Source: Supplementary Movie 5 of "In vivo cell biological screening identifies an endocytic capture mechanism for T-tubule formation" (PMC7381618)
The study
The authors use live imaging and electron microscopy in zebrafish embryos to study how the T-tubules of skeletal muscle form. T-tubules are the membrane tubules that carry the electrical signal into the depth of a muscle fibre.

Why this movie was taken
It is part of a set of tracer injections at early stages of T-tubule development. A living, anaesthetised 24 hpf embryo carrying a stable EGFP-CaaX transgene had about 4 nl of a 1 mM Alexa-647-labelled tracer injected into the trunk muscle and was imaged immediately by confocal microscopy. Green is EGFP-CaaX, a general membrane marker that labels the sarcolemma (the fibre's surface membrane) and T-tubules; magenta is the tracer; overlap looks white. The supplement names the tracer as Alexa-647-UTP, but the main text cites this movie for Alexa-647-dextran (10,000 MW, a fluid-phase marker), so its identity is unsure. Single panel; the printed clock runs from 00:00 to 49:30 min, about 30 s per frame judging by the frame count. No scale bar is visible in the frames supplied.

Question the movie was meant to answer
Where is the injected tracer found in and around the muscle fibres, and does its distribution change over time?

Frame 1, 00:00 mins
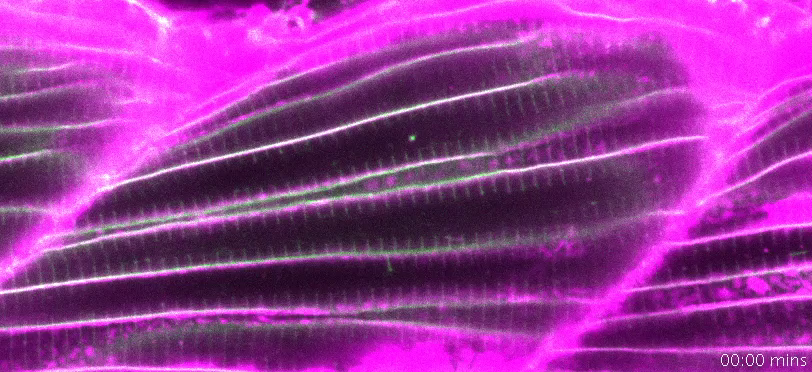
These are elongated skeletal muscle fibres of the embryonic trunk, running between the connective-tissue boundaries (myosepta) that separate neighbouring muscle blocks. In mature muscle, an action potential travels along the sarcolemma and down T-tubules, whose voltage sensors trigger calcium release from the sarcoplasmic reticulum, so myofibrils deep in the fibre contract together. At this age the tubule network is still being built. A tracer that cannot cross membrane tests which compartments open to the outside, and whether fibres take up fluid into internal vesicles over time; dextran and UTP should both behave this way.

The tracer already floods the extracellular space, filling the myosepta and outlining the EGFP-CaaX-labelled sarcolemma between fibres. Short, regularly spaced transverse membranes project inward from the sarcolemma, as expected of nascent T-tubules repeating with the sarcomeres. Many carry faint tracer, suggesting that their lumens are already open to the outside. Most fibre cores exclude it, so their surface membranes are intact; the haze near the slanted septa may be out-of-focus tracer.

Across one septum, a fibre-shaped area is filled with tracer, probably a fibre torn by the injection. A nearby fibre contains bright rounded patches, which could be endocytic compartments or damage; one frame cannot distinguish them.

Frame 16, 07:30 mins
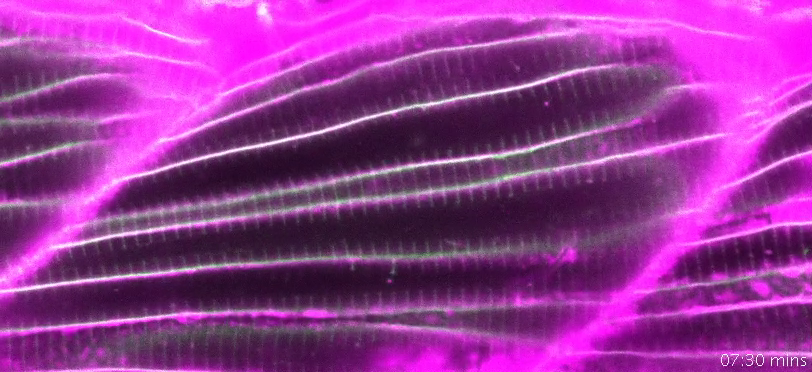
A forming tubule now appears to be handling a parcel of extracellular fluid. In a lower fibre, one EGFP-CaaX-labelled tubule already reached about one and a half sarcomere spacings into the core at 00:00, well beyond its neighbours. A faint tracer spot shows just past its tip from about 01:30, is clear by 03:30 and is several times brighter by 06:30-07:30. It carries much more tracer than membrane marker and swings with the tip. This is probably an endosome budding from the tubule or docked on it; a swollen tubule end still open to the outside is also possible, since a thin neck would not be resolved.

Elsewhere the fibres hold their barrier: cores exclude tracer, which stays in the septa, between fibres and faintly along the transverse membranes. A leaky sarcolemma should have let the cytoplasm fill steadily.

The narrow central fibre shows a clearer ladder, and its rounded tracer patches fade in place as the ladder replaces a grazing view of its surface. The optical section is therefore sampling a different depth, so tubule growth cannot be inferred.

Tracer clusters beside the septum look more compact, as vesicles or extracellular pockets would. Across the septum, the rounded patches persist.

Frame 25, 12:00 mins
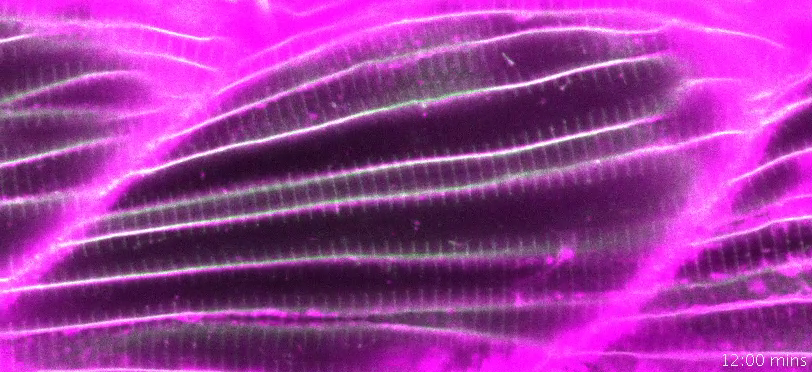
The tubule and tracer spot in the lower fibre now come together. After 07:30 the spot moves about three-quarters of a sarcomere spacing back toward the sarcolemma, lies against the shortened tubule at 08:30-09:30, and both are lost from view by 10:00. An endosome drawn back along its tubule would look like this, and so would a flexible tubule end folding and then tilting out of the optical section; fusion is not resolved.

In the wide dark fibre above, tracer spots begin to appear deep in the core. One at mid-depth is present from about 09:30 and stays within a sarcomere or so of the same place to 12:00, when two spots lie side by side. Few or none were detectable there in the first eight minutes, although the fibre's width and the sharpness of its tubules barely changed, so uptake is more likely than drift alone. They are probably fluid-filled endosomes, though their formation is not seen.

The cores stay dark and tracer persists along the transverse membranes. The central ladder continues, and a similar ladder spans a fibre across the septum. A patch of membranes emerging in an upper fibre probably reflects the section grazing its surface, and slow focal drift could also explain the shrinking rounded patches across the septum.

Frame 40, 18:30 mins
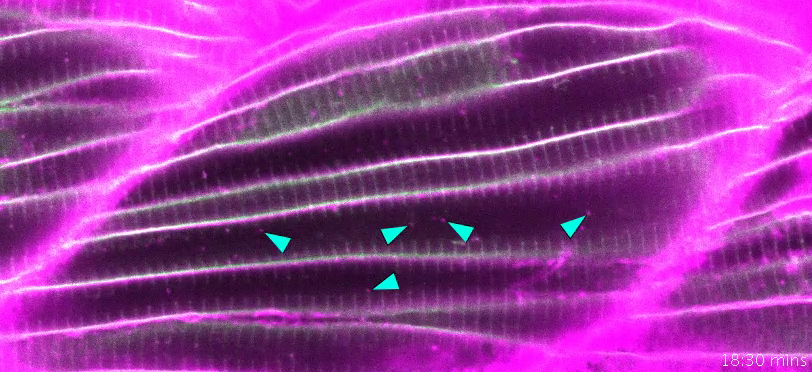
The wide dark fibre probably now holds small parcels of swallowed extracellular fluid. The authors' arrowheads, which first appear at 18:30, point to five faint tracer spots in the cores of two neighbouring fibres. The surrounding cytoplasm stays dark, so the tracer is enclosed rather than leaking in. The spots are scattered rather than spaced like sarcomeres, which favours vesicles over tubules cut in cross-section.

They are not all isolated from tubules. One marked spot is the mid-core compartment seen since about 09:30, and from about 16:30 a thin stalk carrying both EGFP-CaaX and tracer runs from it toward the transverse membranes at the nearer sarcolemma. The marked spot in the fibre below lies close to tubule tips. The stalk suggests an endosome tethered to, or formed from, a tubule; a long tubule with a swollen end also fits.

Near the opposite sarcolemma of the wide fibre, an EGFP-CaaX-rich bar lies lengthwise at the tubule tips and brightens, and by 18:30 a separate tracer-rich spot lies just beyond its septal end. In the lower fibre, the long tubule reappears about 12:30-14:30 without its bright spot. The upper membrane patch and the fading patches across the septum still fit focal drift.

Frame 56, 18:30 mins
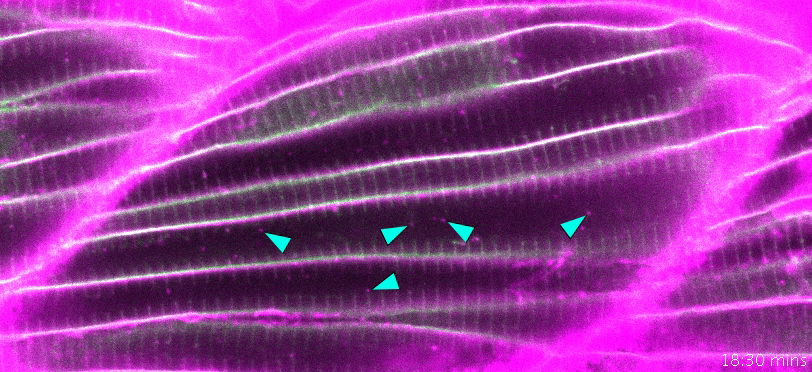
The muscle fibres do not advance in time here: the clock stays at 18:30 while the authors hold one image to point out the tracer spots. The spots' unchanged positions therefore say nothing about how long they last or whether they move, and the constant dark cores add no new evidence that the sarcolemma is sealed.

The held image does show that the marked spots are not the only candidates. The same fibre contains several unmarked tracer spots, some near its sarcolemma and others deeper. At its tubule tips, the EGFP-CaaX-rich bar and the tracer-rich spot just beyond it differ in composition: the bar is rich in membrane and the spot in fluid, so they are probably a tubule segment and a neighbouring endosome rather than one compartment. One deep marked spot still has its faint stalk toward the tubules, so depth alone does not prove that a spot is detached. In the fibre above, another elongated spot lies near the inner tips of the transverse membranes. Spots near the surface or a tubule tip could be vesicles that recently formed there or swollen tubules still open to the outside.

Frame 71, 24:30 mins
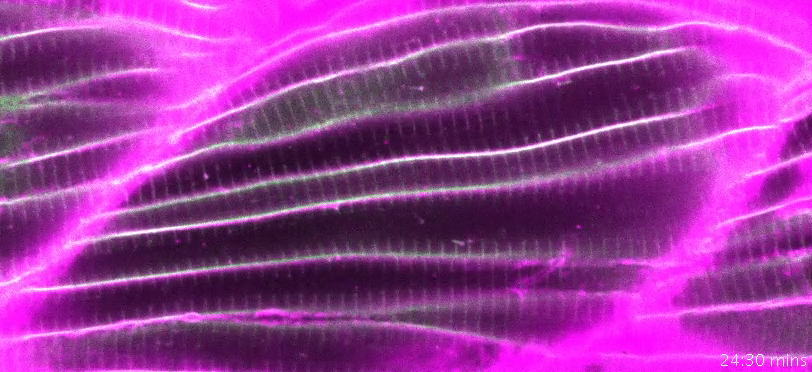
The fibres' tracer compartments now separate into fixed and mobile ones. The stalked spot that the authors marked deep in the wide fibre stays within about one sarcomere spacing for all six minutes, and its thin link toward the tubules remains visible. An endosome tethered to a tubule, or a tubule with a swollen end, would behave this way.

Two spots nearer the septum do move. They lie apart until 20:00, occupy one place as a single brighter spot from 20:30, and are separate again by 22:30, one much brighter than the other. The combined spot is about as bright as the two together, as expected of vesicles meeting; fusion followed by division cannot be told from overlap. The remaining marked spots fade or leave the section by about 21:00.

The EGFP-CaaX-rich bar at the tubule tips keeps its place, apart from turning compact for a moment at 21:00. A tracer-rich, EGFP-poor spot stays beside its septal end, touching it at times. This looks like an endosome lingering at a lengthwise tubule segment.

In the upper fibre a double-labelled streak appears by 22:00 and persists. The cores do not fill. Across the septum, the rounded patches shrink, still consistent with focal drift.

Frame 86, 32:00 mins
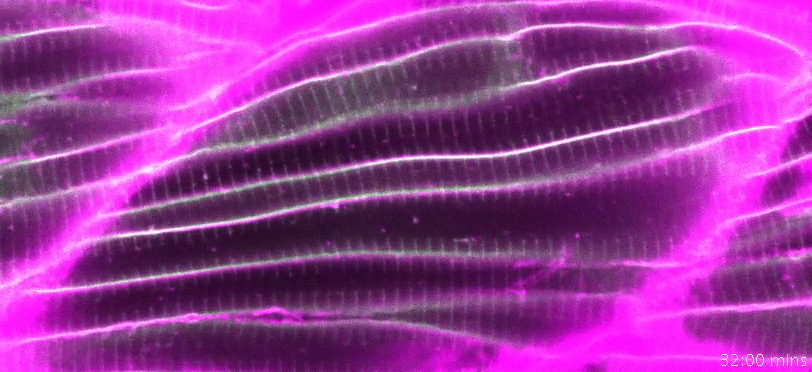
The fibres' tracer compartments are now both shifting and changing shape. In the wide dark fibre, the bright spot near the septum jumps nearly two sarcomere spacings along the fibre between 25:00 and 25:30, while the transverse membranes beside it stay still, and then settles near the tubule tips by about 28:00. Movement that fast, after minutes near one place, suits an endosome carried briefly by a motor on the cytoskeleton, though the motor is a guess.

At the tubule tips nearby, the EGFP-CaaX-rich bar stays put, spanning about one sarcomere. The tracer-rich spot at its septal end remains, sometimes separate and sometimes touching. The deep spot loses its visible stalk after about 26:00 but stays in the same neighbourhood, so it may have detached or its link may have left the section.

Across the septum, faint tracer beneath the sarcolemma gives way by about 27:00 to a compact cluster among the transverse membranes. It resolves into a few adjoining spots around 28:30-30:30 and is weaker by 32:00. Endosomes gathering could produce this, but nearby membranes shift in focus, so new uptake is not established. Fibre cores still do not fill.

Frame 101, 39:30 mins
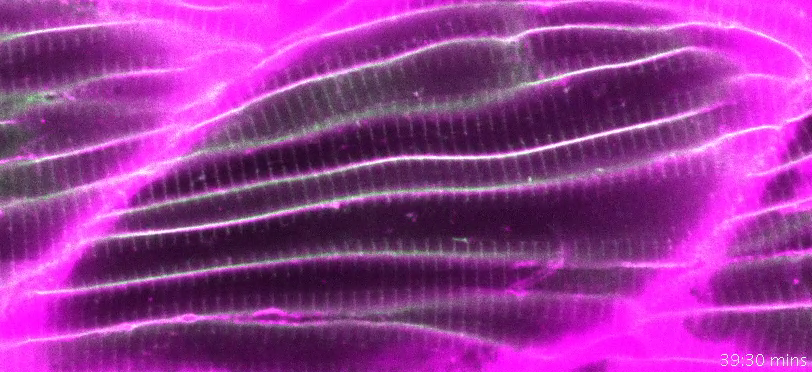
The fibres keep their tracer in small compartments, some of which are remodelling while others stay fixed. Across the septum, the cluster of adjoining spots gives way by about 35:30 to one compact spot that lasts to 39:30. Endosomes may have merged or condensed, but no fusion is resolved, and the neighbouring spots could also have left the optical section.

Deep in the wide dark fibre, the compartment that the authors marked earlier grows from a single spot into an irregular, sometimes divided body while moving less than about a sarcomere. That flexibility suits an endosome extending or contacting others better than a fixed tubule cross-section.

The EGFP-CaaX-rich bar at the tubule tips is unchanged, and the tracer-rich spot still sits at its end, brightest around 35:00-37:00 and fainter after. A stable tubule segment with an endosome beside it explains the pair best.

In the upper fibre, the double-labelled streak seen since 22:00 is clear at 34:00-36:00 and then rounds up by about 38:00. It is an old compartment changing shape rather than new uptake. EGFP-CaaX-rich spots appear at the sarcolemma of the narrow fibre, probably membrane folds or vesicles. The ladders keep their spacing, and the cores do not fill.

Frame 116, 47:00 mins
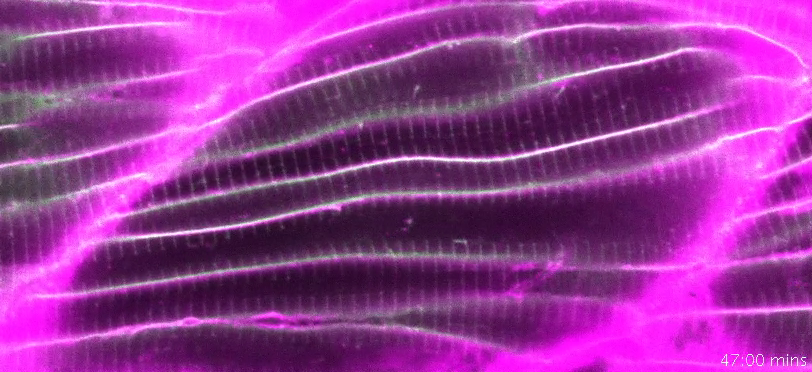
The long pairing of fluid spot and tubule segment in the wide dark fibre now ends. The tracer-rich spot that had stayed beside the EGFP-CaaX-rich bar fades after 41:00 and is no longer distinguishable by about 44:00, while the bar remains with its own tracer. The endosome may have moved off, joined the bar or left the optical section; the bar's tracer does not rise, which gives no support to it emptying its contents there. The bar now joins the tips of two neighbouring transverse membranes, like a lengthwise tubule link.

In the upper fibre, the core spot lengthens from about 42:00 and points a thin tail toward the tubules of the nearer sarcolemma. In the fibre below, another compartment is briefly forked and elongates by 46:00-47:00. Endosomes extending tubules or touching T-tubules would explain these shapes. The deep compartment in the wide fibre keeps shifting between adjoining spots and one irregular body.

Across the septum, the compact spot puts out an arm at about 44:00 and by 47:00 is a loose, faint group of spots, so it has probably broken up or spread rather than simply gone out of focus. Fibre cores still do not fill, and the ladders keep their spacing.

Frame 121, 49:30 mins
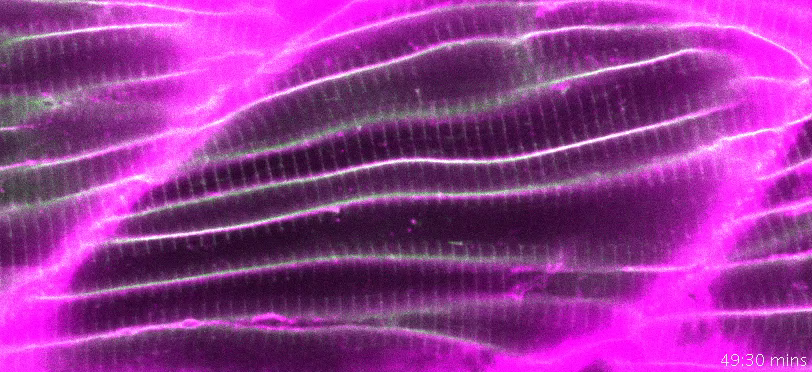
The fibres end the movie as they began, with tracer outside them and faintly along their transverse membranes, but now also in small internal compartments that were scarce in the wide dark fibre at the start. The cores remain unfilled. After nearly 50 minutes, this strongly supports an intact sarcolemma, tubule lumens open to the outside and probable endocytic uptake.

Some compartments are still flexible. The upper fibre's core streak is shorter from 48:00, yet it keeps a thin tail that meets a tubule at the nearer sarcolemma, so it may be attached there. The forked one below also becomes more compact. The deep compartment in the wide fibre finishes as two separate spots, suggesting division or endosomes lying together, although the final frame is grainier and a thin link could be missed.

The bar at the tubule tips stays put and keeps about the same proportion of tracer to EGFP-CaaX, so it shows no sign of losing its contents. Near the opposite septum, faint rounded loops persist at the inner tips of neighbouring transverse membranes, possibly lengthwise tubule links or attached endosomes. No budding is resolved, so the tubules' contribution to uptake remains open.

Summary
Embryonic muscle fibres build T-tubules as transverse membranes continuous with the sarcolemma, repeating with the sarcomeres. In mature muscle these carry the action potential inward to trigger calcium release. From 00:00, tracer filled the septa and spaces between fibres and lay faintly along the EGFP-CaaX-labelled transverse membranes, suggesting that these nascent tubules were already open to the outside. Most fibre cores excluded it to 49:30, so their sarcolemma stayed sealed; a fibre-shaped, tracer-filled area across one septum was probably injection damage. Ladders became clearer by 07:30-12:00, but focal drift explains this as well as growth does.

Internal tracer spots repeatedly lay beside tubules. One brightened at the tip of an unusually long tubule between 03:30 and 07:30, moved back along it and was lost by 10:00. Another, marked by the authors at 18:30, lasted from about 09:30 to 49:30, with a stalk toward the tubules at about 16:30-26:00. A third stayed beside a lengthwise bar at the tubule tips from 18:30 until 42:00-44:00. Other spots met, jumped along the fibre or changed shape. They are probably swallowed extracellular fluid, although no budding or fusion was resolved.

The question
Largely answered. Tracer lies in the septa and between fibres, faintly along the transverse membranes, and in small spots inside otherwise dark fibres, as 00:00, 12:00, 18:30 and 49:30 show. The extracellular and tubule pattern persists and cores do not fill. Internal spots do change: in the core of the widest dark fibre, about one or none was detectable per frame in the first eight minutes, and about three to four from 12:00 to 23:00, while that fibre's width and tubule sharpness barely changed. The count then fluctuated between about two and four without a further lasting rise. The fibre below showed no such increase, so this is likely uptake in one fibre rather than a measured rate for the tissue. No frame shows whether vesicles arise from tubules or the sarcolemma. The tracer's uncertain identity does not alter where it is seen.

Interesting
First, the EGFP-CaaX-rich bar at the tubule tips stayed for more than 40 minutes, from about 07:30 to 49:30, spanned about one sarcomere and ended joining two neighbouring tubules. The study's movie of 30-39 hpf embryos shows transient lengthwise links in this position, so a lengthwise tubule element is the best reading, with moderate confidence. The tracer-rich spot beside it was probably a separate endosome. Photobleaching the bar's tracer would test refilling from outside, and correlative electron microscopy would show its connections.

Second, a deep compartment had a stalk toward the tubules, lost it, then alternated between one irregular body and adjoining spots, ending as two by 49:30. This suggests an endosome first tethered to a tubule and then remodelling, with moderate confidence. Fast volumetric imaging with Rab5 or Rab7 reporters could separate division from chance proximity.

Third, irregular tracer deposits at neighbouring fibre boundaries near the septum became joined by an oblique band, visible by about 15:00 and still there at 49:30. This could be an extracellular cleft between fibres or a deep sarcolemmal infolding; confidence is low. Mosaic membrane labelling of single fibres in three dimensions, with tracer washout, would distinguish them.

